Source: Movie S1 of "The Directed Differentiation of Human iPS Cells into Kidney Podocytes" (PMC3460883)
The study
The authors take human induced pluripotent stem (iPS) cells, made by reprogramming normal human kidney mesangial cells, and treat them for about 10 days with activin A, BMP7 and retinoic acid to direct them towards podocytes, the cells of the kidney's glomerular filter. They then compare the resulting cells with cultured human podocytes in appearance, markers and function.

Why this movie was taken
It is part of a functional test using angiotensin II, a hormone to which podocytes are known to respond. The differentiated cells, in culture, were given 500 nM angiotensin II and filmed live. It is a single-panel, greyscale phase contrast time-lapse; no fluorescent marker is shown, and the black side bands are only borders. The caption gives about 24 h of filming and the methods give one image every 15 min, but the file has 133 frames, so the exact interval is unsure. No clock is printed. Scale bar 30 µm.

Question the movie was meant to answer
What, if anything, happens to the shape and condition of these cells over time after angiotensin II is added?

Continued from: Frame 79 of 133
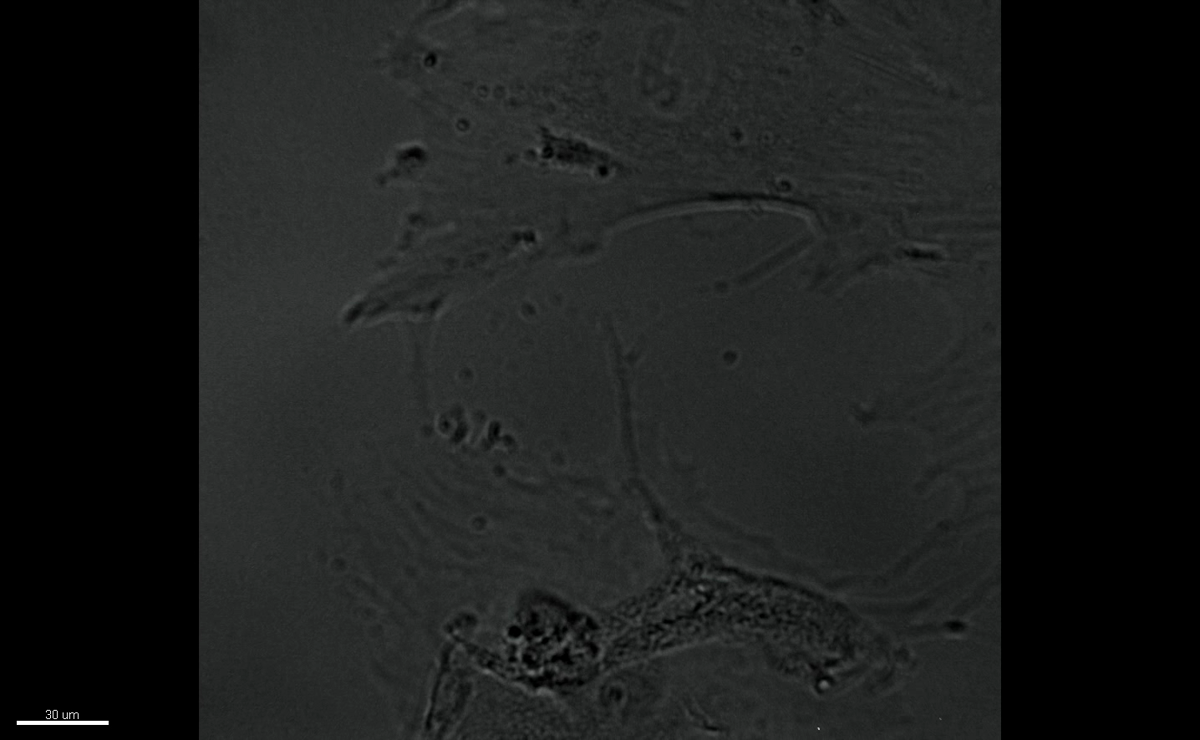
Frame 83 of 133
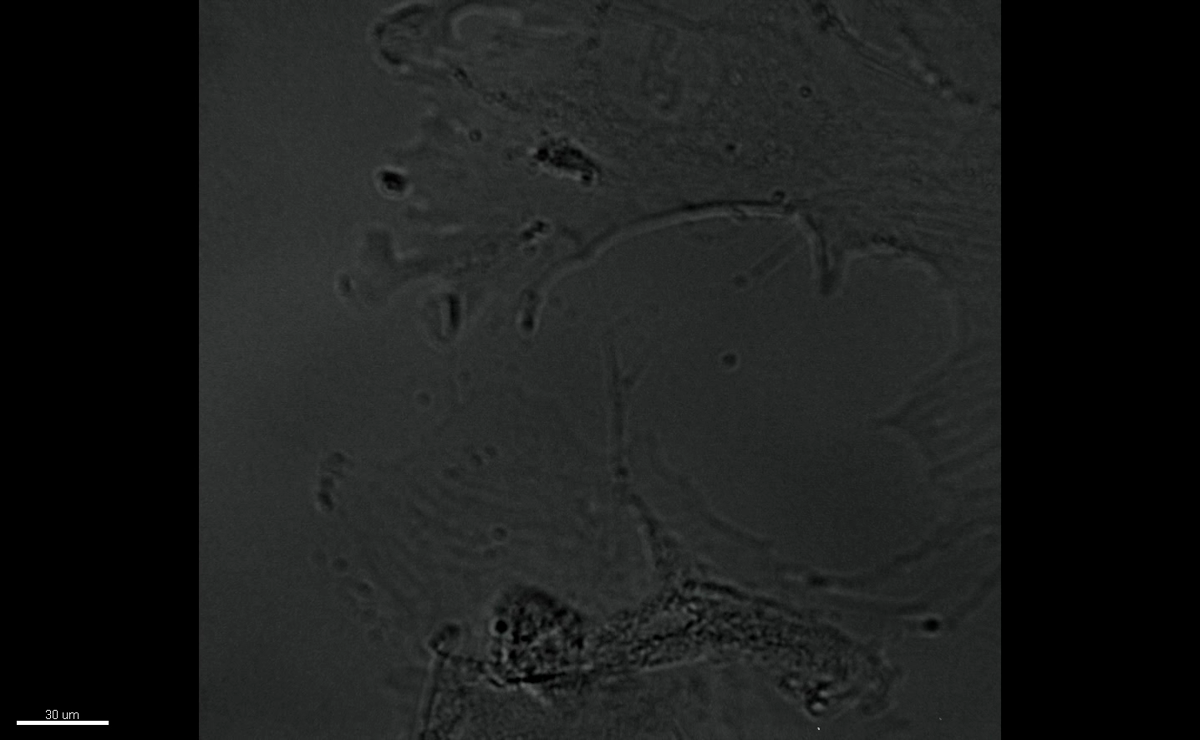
The upper cell loses its renewed link to the central cell and turns to folding its free edge, which suggests that protrusion is still active but new adhesions rarely last. Its wedge draws back as the thin strand fades, rounds into a phase-dark knob, stretches out on a short stalk, then flattens. Small pegs remain along the margin, and a large curled fold appears farther up. The link noted last time was therefore only brief.

The arch beside it lengthens and splits into scallops, with a sharp spike between two inward curves. Contractile cortex pulling between a few surviving anchors would give this shape.

The central cell's ruffles move from its corner to its outer margin and then toward the tether, each largely gone one frame later, yet its thin sheet stays spread. The freed tether kinks, becomes beaded and slips back only another 5–8 µm or so, consistent with slack and lingering adhesion along its length.

Over about 45–60 min, edge turnover outpaces any net shrinkage. The upper cell's nucleus persists, and angiotensin II's contribution remains unproven.

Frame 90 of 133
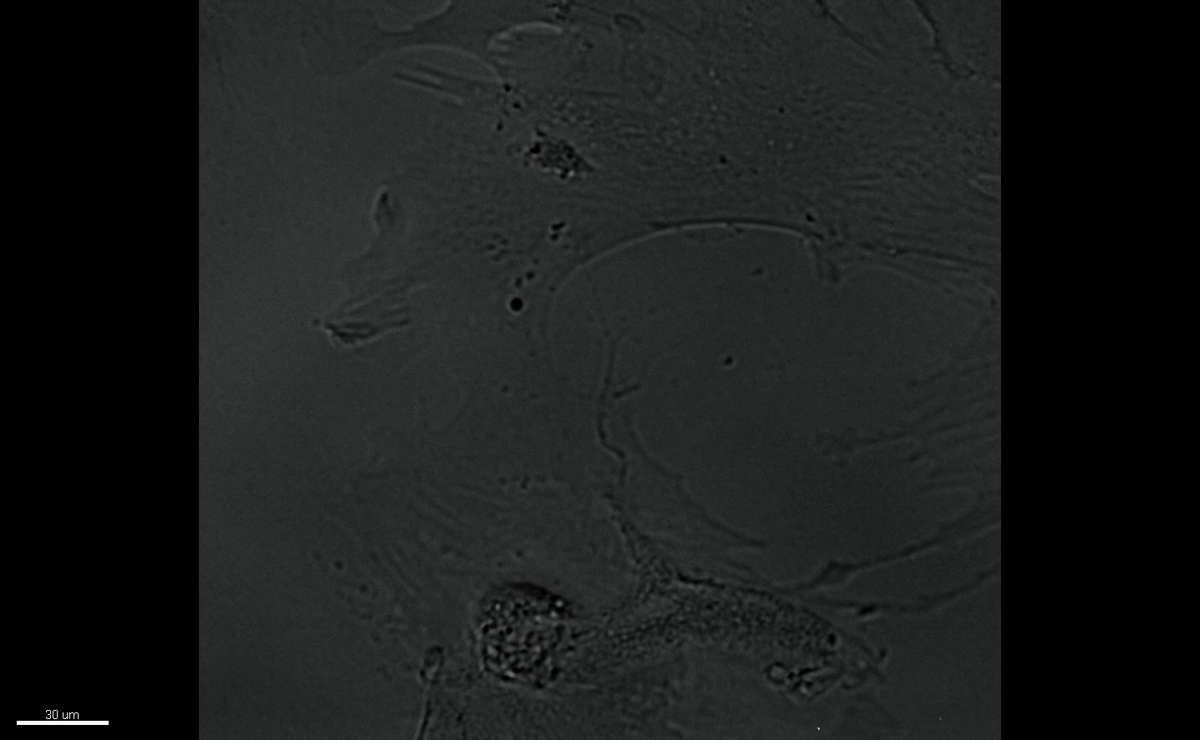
The upper cell now crosses the gap with a broad, thin sheet instead of isolated strands. Its pegs first lengthen into threads, with thick folds appearing beside the dense cell's tether. A continuous concave margin then runs from the upper cell's arch down toward the central cell and tether, persisting in outline through the latest frames. Branched actin probably fills in between the first protrusions, while cortical tension smooths the edge. The two sheets meet or overlap, but a true junction cannot be shown. My remark that adhesions rarely last needs softening: this broader contact outlives several of the strands.

The upper cell's outer folds also flatten into a spread margin, though ruffles recur at its tip. The dense cell's tether becomes wavy and nearly separates from its base, suggesting slack and local adhesion. The granule ball looks rounder, although refocusing partway through sharpens its outline, so stress remains unproven. Over roughly 1–2 h, spreading outweighs retraction here, arguing against steady general contraction under angiotensin II.

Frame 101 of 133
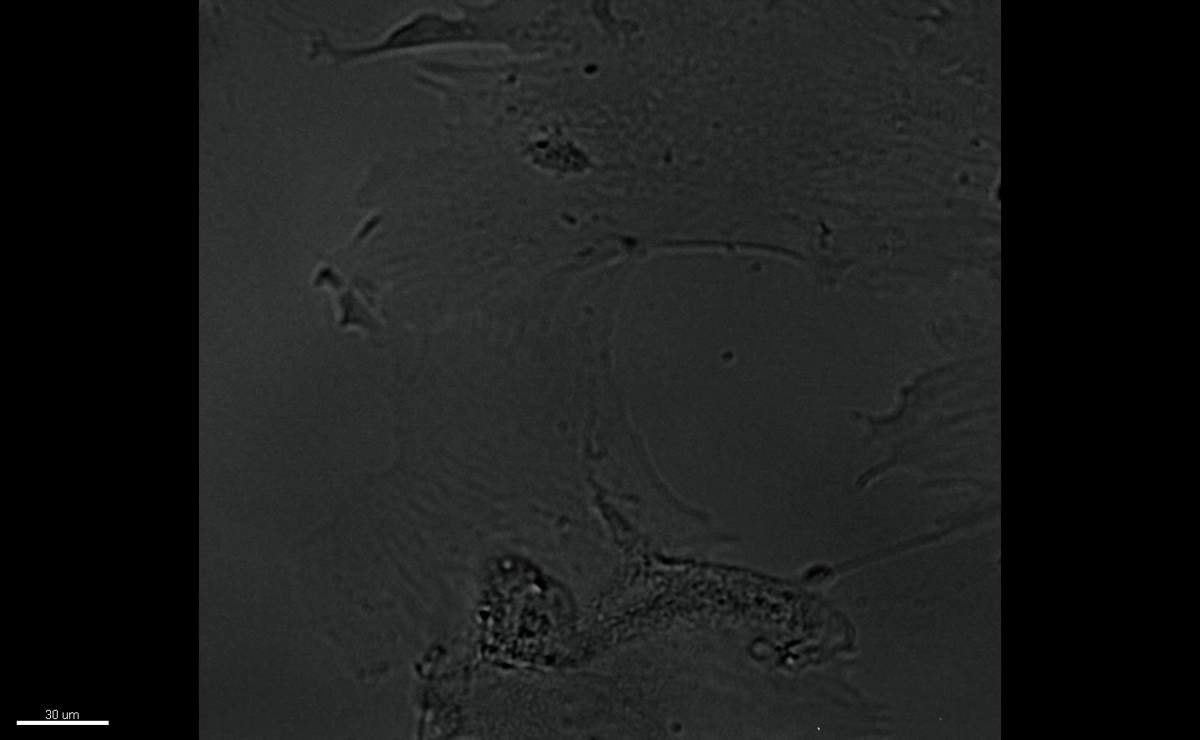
The upper and central cells are consolidating their broad contact, so spreading still outweighs retraction between them. The shared sheet has pushed roughly 15–20 µm into the enclosed gap and widened on its outer side, while the arch's curved shoulder gives way to a straighter, thicker cord. Actin-rich sheet probably fills the corner while tension gathers fibres along the free edge. Folds keep ruffling at the outer margin. At the top, a dense fold stretches into a tapered process that persists, suggesting that its tip adhesion holds.

The dense cell and granule ball shift together toward the upper cell by about 5–7 µm. The dense cell's rear shortens, and one of two nearby strands from the fibrous neighbour beads and disappears; the other remains, ending in a bulb. The tether keeps kinking and fades into the sheet.

The ball loses its compact outline again and reveals a smooth oval, perhaps a nucleus or vacuole, which weakens progressive death as the explanation. Over roughly 2–3 h, the response remains local remodelling, with angiotensin II's role unproven.

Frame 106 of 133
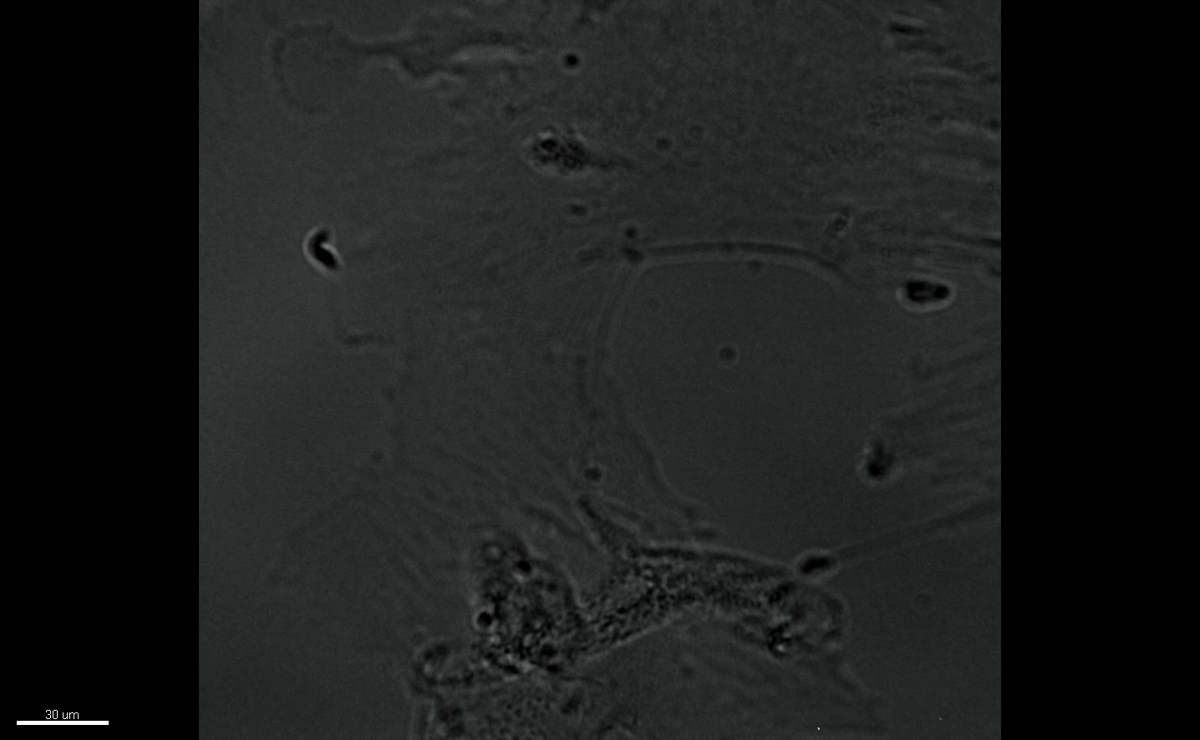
The upper cell is now turning a held process into a spreading front, while other stretches of its edge keep folding without lasting gain. The tapered process at its top thins and opens at the tip into a broad, faint, rounded lobe. This supports the earlier inference that its tip adhesion held, with branched actin probably filling in around it. Farther down, the outer margin goes from paired knobs to a thick spindle, a compact knob, a flattened lobe, then a curled fold, each lasting about one frame.

The neighbour across the enclosed gap behaves similarly: its clawed edge draws back and gathers into two compact folds. The central cell raises one brief outer ruffle, already gone.

The shared sheet and its cord persist, and the dense cell stays tied to its bulb-ended strand. The granule ball shows more rounded vesicles, but a focus change limits any reading of stress. Over about 55–75 min, vigorous edge turnover in spread cells still argues against general collapse, with angiotensin II's part unproven.

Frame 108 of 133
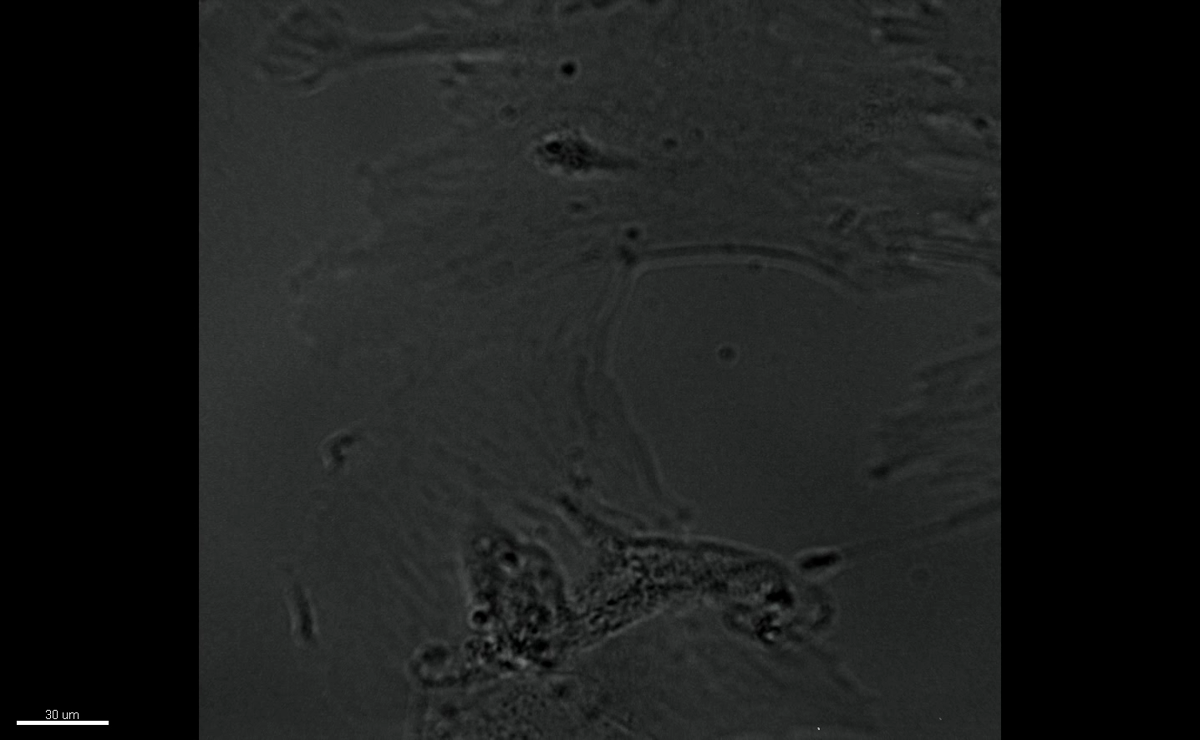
The cells are converting folded edges back into spread lamellae, so the last burst of ruffling did not end in net retraction. The upper cell's curled fold shrinks to a small knob, then gives way to a thin margin about 10 µm farther out; folding there was therefore not wholly without gain. Its newly opened lobe at the top acquires fan-like ridges on a thicker stalk, probably actin ribs or folds forming as new adhesions take load. Across the gap, the neighbour's compact folds also flatten, leaving a ribbed, pointed edge.

The central cell throws up a long, beaded curl beside the granule ball, gone one frame later, while smaller folds appear farther along its outer margin.

The dense cell shifts about 5 µm away from the bulb-ended strand, and the ball 2–3 µm the same way, while a granule in the gap stays put. The bulb stays behind, so that contact may be loosening. The shared sheet's edge gives slightly but holds. Over roughly 20–30 min, this fast, reversible turnover shows active motility, without isolating angiotensin II's effect.

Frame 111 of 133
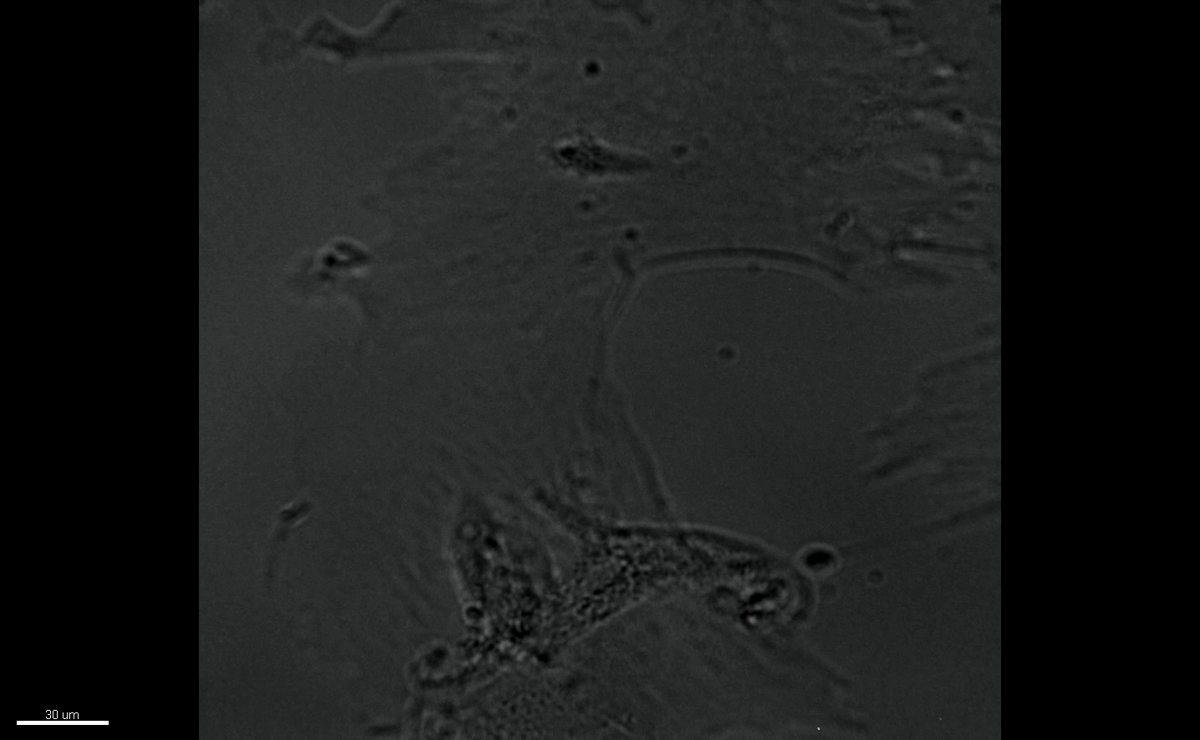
The upper cell folds its newly flattened edges up again, so the return to spread lamellae I described last time was brief there. The fan-ribbed lobe gathers into a dense fold with a curled arm. Farther down, its outer margin raises one ruffle, then two, and ends with a compact phase-dark knob rimmed by a halo. Weak adhesion behind an actin-driven front would let the sheet lift and fold this way. The central cell does the reverse at first: its outer folds flatten into a broad thin margin before one small fold returns.

The dense cell and granule ball shift another 4–6 µm, while the bulb stays put, rounds up and its strand fades. This supports a loosening contact, though they still touch. The upper cell's dark granular body moves about 4–5 µm inward while some nearby granules stay still, suggesting internal repositioning rather than drift.

The shared sheet and cord hold. Over about 35–45 min, edges cycle without general contraction, leaving angiotensin II's role unproven.

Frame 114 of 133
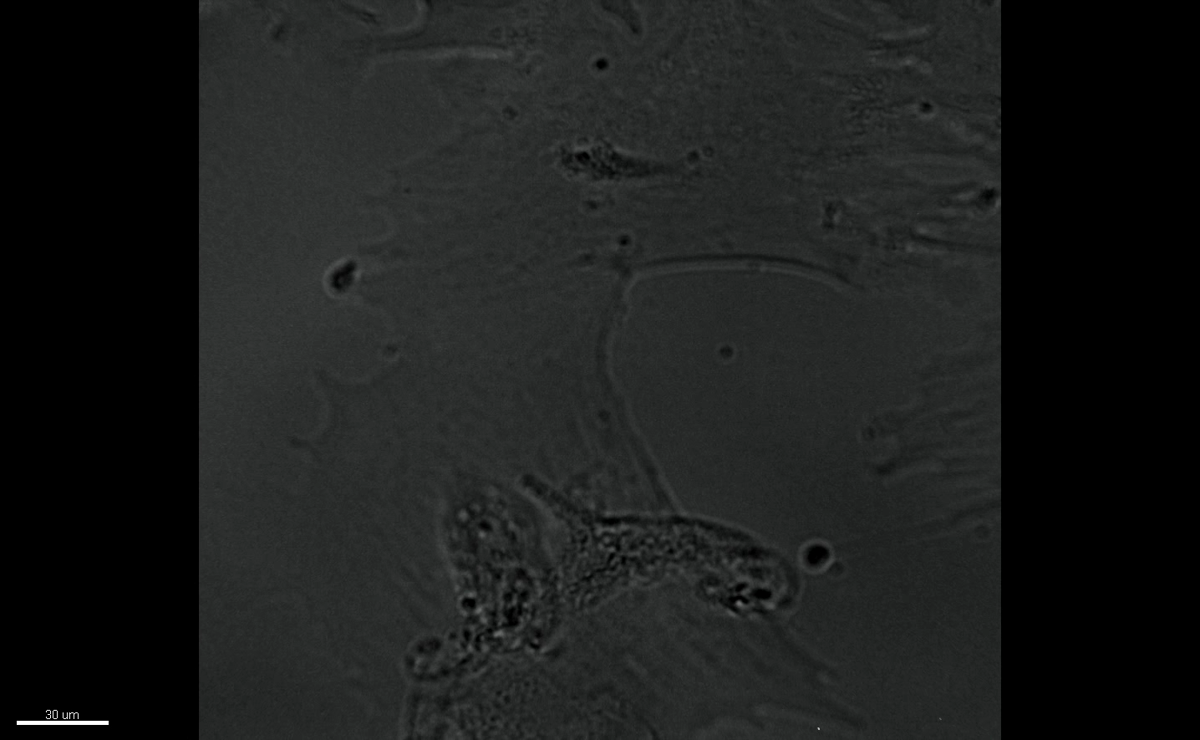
The dense cell is pulling free of its bulb-ended contact. Its rounded end moves back about 4–5 µm over roughly 30–45 min, while the bulb and a granule in the gap barely move. A narrow clear space now separates them, so the loosening inferred earlier has probably become detachment, with the bulb left on its faint strand. At the opposite end, its short arm thickens and extends a few micrometres, suggesting continued polarised movement.

The upper cell's outer fold lengthens briefly, then contracts into a compact phase-dark knob, while its dense top fold opens into a thin, curved margin. The central cell's fold vanishes at once, and scallops with pointed ends appear between it and the knob, probably cortex bowing inward between surviving adhesions.

The cord bordering the shared sheet smooths into a single curve, consistent with sustained tension. The granule ball broadens slightly, weakening the case for progressive rounding or death. Spread bodies persist; angiotensin II's contribution remains unproven.

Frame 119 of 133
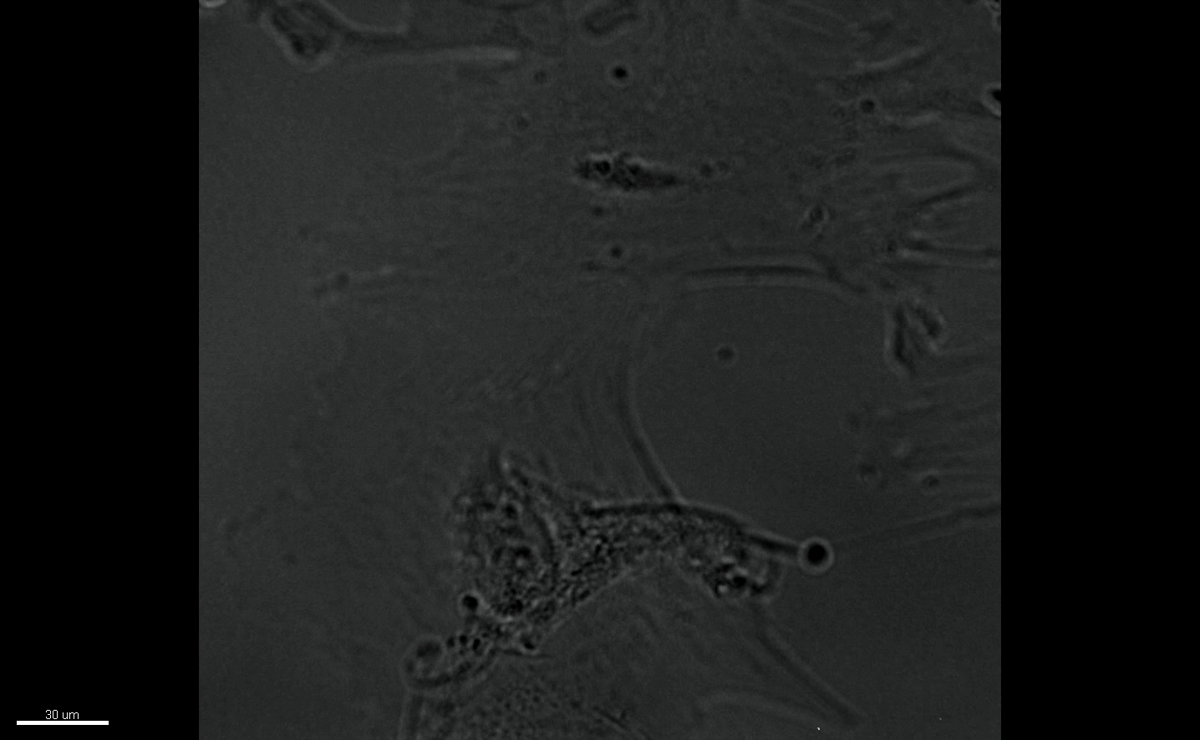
The dense cell has regained its hold on the bulb, now through a narrow process instead of its rounded end. That end first squares off, then a dark point grows from its upper corner and reaches the bulb in the last two frames, while the bulb and a granule in the gap stay put. The detachment I described was therefore temporary, or a thin remnant persisted unseen. Directed protrusion and tension along an old remnant would look alike. At the other end, its short arm shifts several micrometres and merges with the granule ball's edge.

The upper and central cells' shared sheet fills its upper corner. A small curl rises there, then flattens, leaving a rounder, fainter edge, while faint parallel lines behind the cord suggest fibres aligning under tension. The outer knob and scallops give way to brief folds and finally a broad thin margin. New folds rise at the top process and on the neighbour across the gap.

Over about 55–75 min, contacts recover and sheets spread, again without general contraction; angiotensin II's role remains unproven.

